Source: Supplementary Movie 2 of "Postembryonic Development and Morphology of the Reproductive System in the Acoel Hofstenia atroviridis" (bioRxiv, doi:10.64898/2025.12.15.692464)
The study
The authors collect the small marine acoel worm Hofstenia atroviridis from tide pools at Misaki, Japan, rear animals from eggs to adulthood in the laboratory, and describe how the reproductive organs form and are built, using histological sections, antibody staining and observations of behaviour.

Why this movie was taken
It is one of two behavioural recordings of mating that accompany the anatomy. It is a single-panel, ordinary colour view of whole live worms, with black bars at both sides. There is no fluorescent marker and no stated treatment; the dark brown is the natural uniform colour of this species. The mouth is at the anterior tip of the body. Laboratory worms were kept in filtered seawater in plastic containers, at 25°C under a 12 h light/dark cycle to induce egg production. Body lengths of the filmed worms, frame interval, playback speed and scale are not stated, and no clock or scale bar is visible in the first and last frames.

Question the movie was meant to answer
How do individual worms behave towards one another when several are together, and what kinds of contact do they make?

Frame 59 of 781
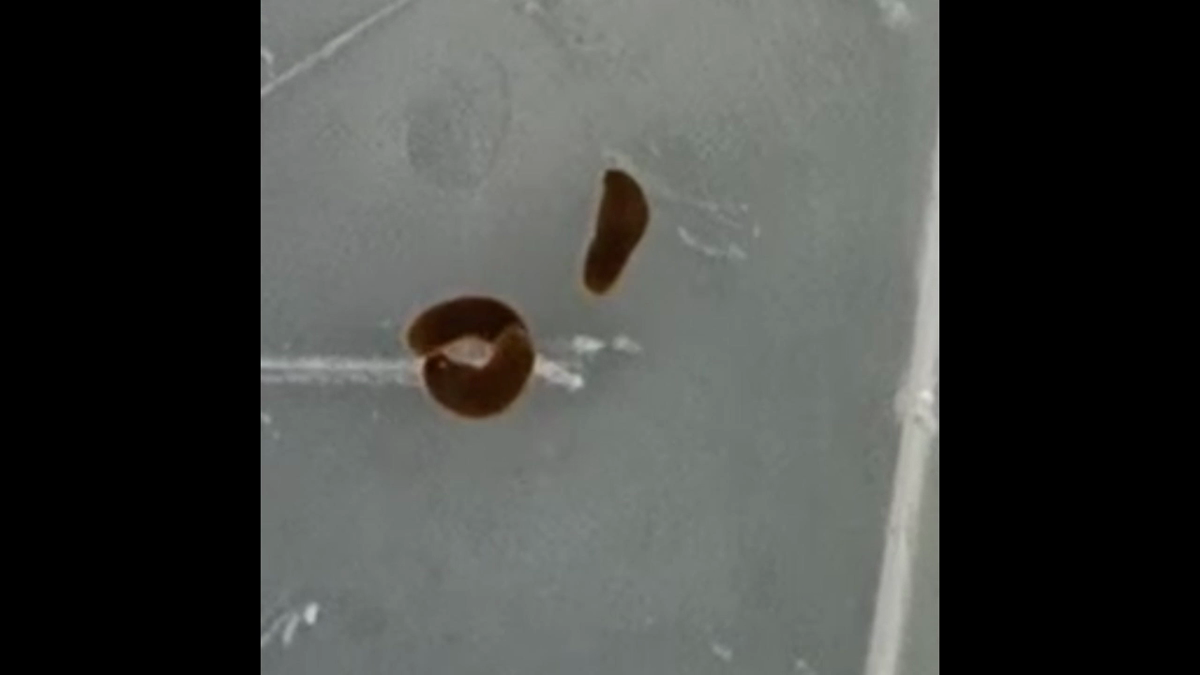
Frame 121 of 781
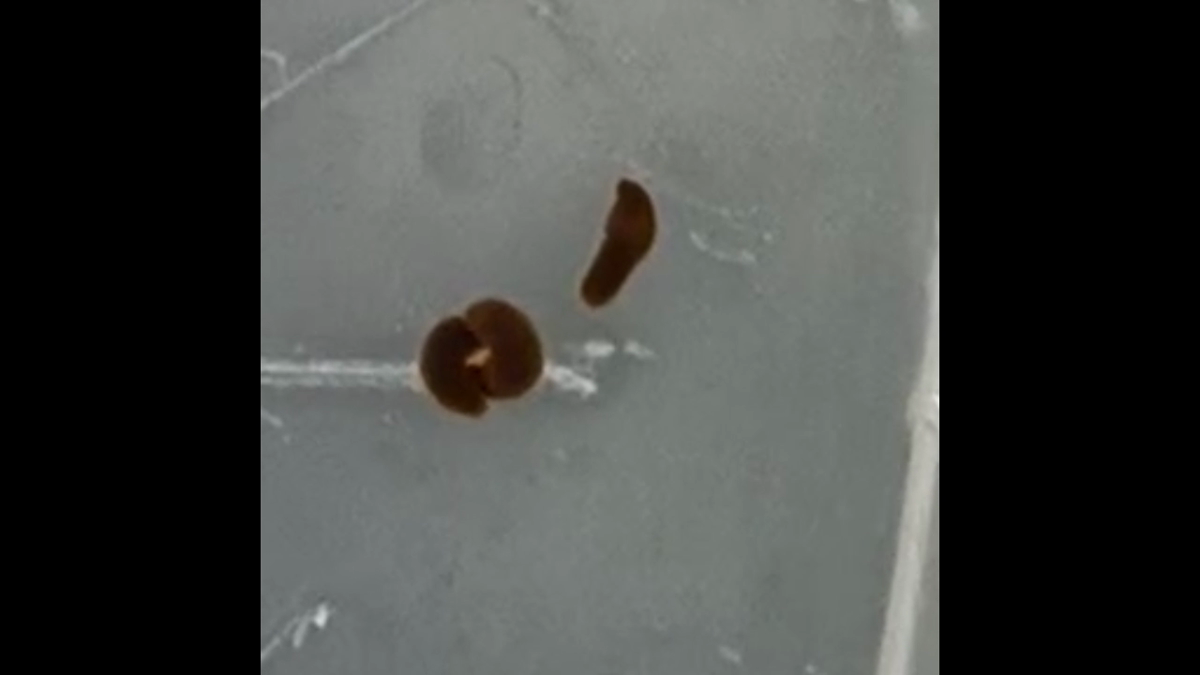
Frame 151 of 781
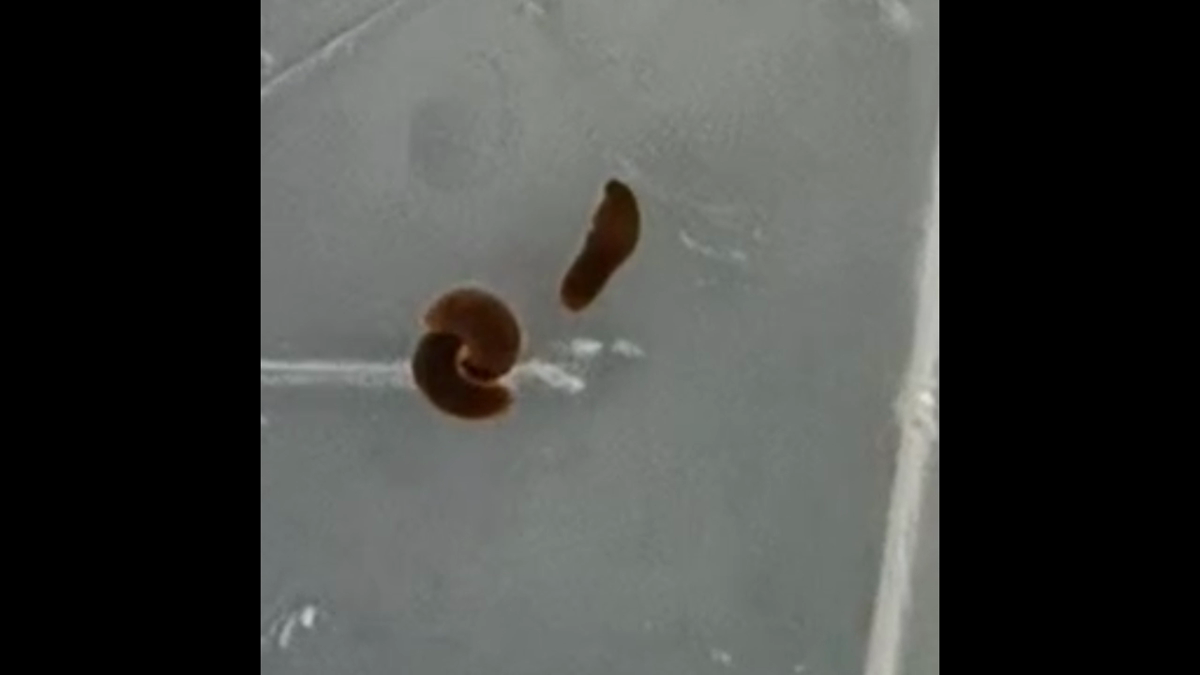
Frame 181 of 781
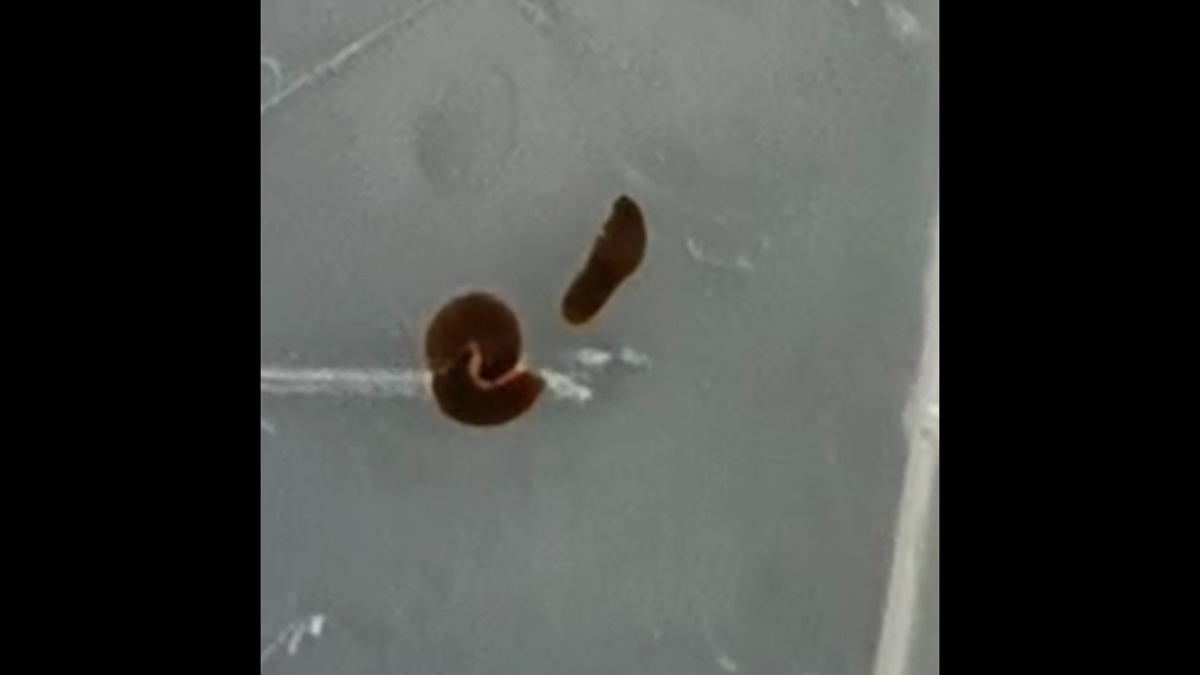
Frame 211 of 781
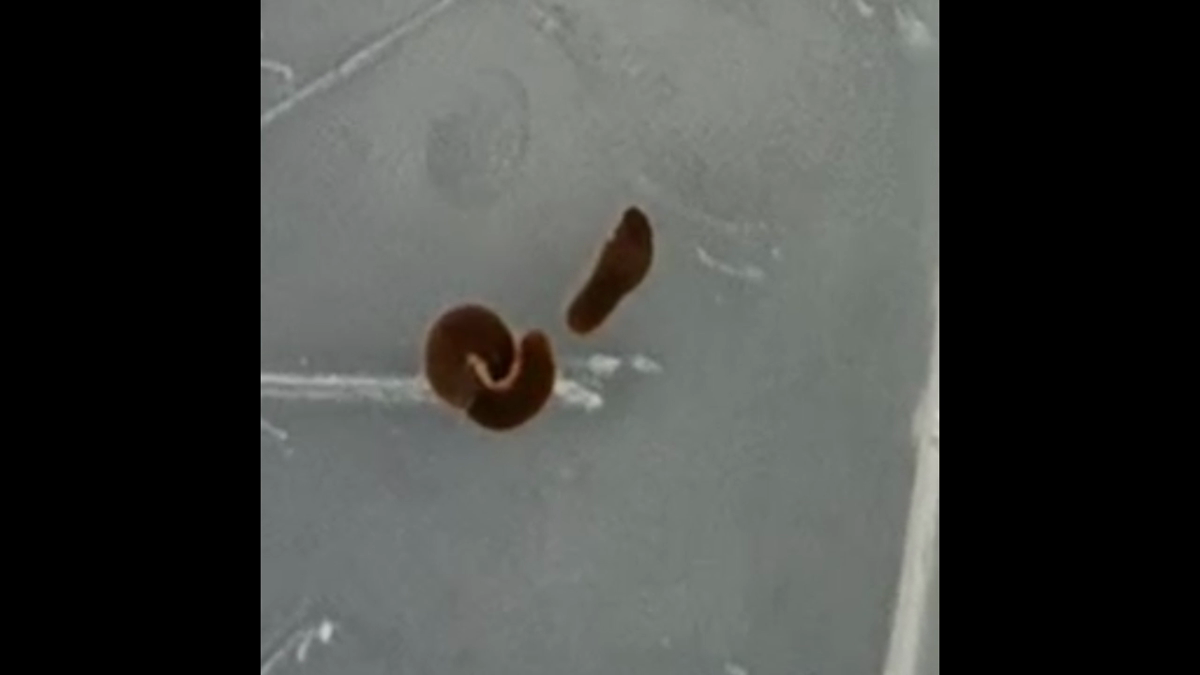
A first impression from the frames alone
The ring returns to nearly the same fit after about a full turn, so the heads may travel with the partner rather than slide along it. Frames 59 and 309 show almost the same arrangement: the folding worm lies across the top with its probable head at the side, and the partner's head covers the folding worm's rear on the opposite side. Between them the pair made about one full turn. If each head crept along its neighbour for the whole turn, the overlap should have changed greatly. Net sliding therefore looks small, although the fit changes within the turn. This weakens the argument in Notes 4 to 6 that moving heads make an anchored penis unlikely, because much of that motion is in the container's frame. A head could stay on one patch of its partner's skin while both animals rotate. Matched gliding speeds without attachment would look the same.

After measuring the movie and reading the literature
Mating worms turn together; one head comes off
In both filmed pairs of mating acoel worms the head-to-tail ring turns with little or no net creep of one head along its partner, while the other head comes off the partner's tail and returns, so matching pictures one turn apart do not show that both heads stayed put.

The decisive test, whether a head is attached to its partner, could not be run: there are no skin marks and no view from below. What follows concerns posture in two rings only.

Hofstenia carries its penis just behind the mouth, at the rounded end of the body, so head position limits where a stab can land. The first reader noticed that the ring looks alike at frames 59 and 309 and suggested that heads travel with the partner rather than along it.

The turn is real in 2 of 2 rings. In Movie S2 the heads go round by 359 and 350 degrees, and in S1 by about 2.2 turns, both anticlockwise. Automatic registration agrees for S2, and camera motion there is negligible in rotation. The likeness of the two frames is looser than claimed: head-to-tail distance is 30 v 50 px, and outline overlap at 309 (0.78) is no better than at 247-269 (0.78-0.81).

The two contacts differ. One head rides on its partner. Steady creep would change the exposed length ahead of it by about 0.61 px per degree; I measured 0.046 +/- 0.013 in S2 and 0.000 +/- 0.011 in S1. Yet it is not fixed: S2 drifts 16 px, and S1 wanders between 57 and 125 px, beyond landmark noise of 6-8 px. The measure does rise, from 116 to 162 px, as the head withdraws, though not monotonically afterwards. The other head leaves the partner's tail and returns, once in S2 (clear about 91-295) and twice in S1. That is the reader's own refutation, and sampling once per turn hides it.

So the caution that motion against the container is not motion against the partner is right for one head in each ring, and wrong as a statement about both. Loosely coupled gliding and probing is my best explanation (about 75%, inferred); an anchored riding head is about 10%. Semen is obvious only as the S1 ring ends, but an unexplained pale spot is already on one S2 worm at frame 53, which may mean earlier transfer.

The paper describes a nose-to-tail circle, probing and stabbing; its only mating figure shows stills, and I found no rotation or contact analysis. The nearest paper opened describes synchronised anticlockwise circling between hypodermic injections in the slug Elysia timida. What is left is a modest acoel example with unequal contacts, in two rings.

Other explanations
1. Riding head physically anchored (stylet or suction) for the turn (about 10%). FOR: no large net advance in 2 of 2 rings. AGAINST: S2 drift of 16 px per turn and S1 excursions of 57-125 px exceed 6-8 px landmark noise; the angle between S1 heads swings 103-194 degrees. Body stretching could produce part of this, so not excluded.
2. Both heads stay on one patch for the whole turn (under 3%). AGAINST: the other head leaves in 2 of 2 rings.
3. Each head creeps steadily round its partner (under 3%). AGAINST: slopes 0.046 and 0.000 against about 0.61 px/degree.
4. Camera or edit artefact in S2 (about 1%): checks. S1 was not checked for camera rotation, but background specks keep their orientation by eye.
5. Re-contact partly set by container position: the other head covers the partner's tail mainly when on the left in both films. Possible contributor (about 25%); untested.

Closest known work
NEAREST: PMC1934903 (opened; sea slug Elysia timida). Same: head-to-tail hermaphrodites, hypodermic transfer, synchronised anticlockwise circling between transfer attempts, usually one circle. Differs: mollusc, 25 timed pairs, visible penis, withdrawn before circling. Left as new: joint turning in two acoel rings, and the unequal head contacts. 
PMC13004597 (opened, passages; Hofstenia miamia): anterior penis with stylets, hypodermic mating, one failed insemination; passages read describe no ring turning. 
PMC8822660 (opened, passages; Macrostomum): mating syndromes, nothing comparable in passages read. 
PMC8802240, PMC11948766 (search openings only): traumatic insemination and suck behaviour; not this measurement. Older acoel literature outside PubMed Central was not reachable.

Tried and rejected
Pale spot on B's tail as a skin mark: 67 v 28 grey levels at frame 59, but 26-36 v 14-19 at 211-259 and not found between; the frame-53 value (105) may be background in the ring's hole. Identity not secure; semen or glint possible. The large pale patch in S1 stays in roughly one image area while the animals turn under it, so treated as a reflection. Whole-ring registration checks the turn but not contacts, and its frame-309 score went against 'same fit'. Colour segmentation not attempted: B's tail is as dark as A. My first draft said the S1 riding head stays put without measuring it; measured, it wanders 57-125 px, so the claim is narrowed to no net advance. Shared anticlockwise direction in 2 of 2 rings is too few to claim handedness.

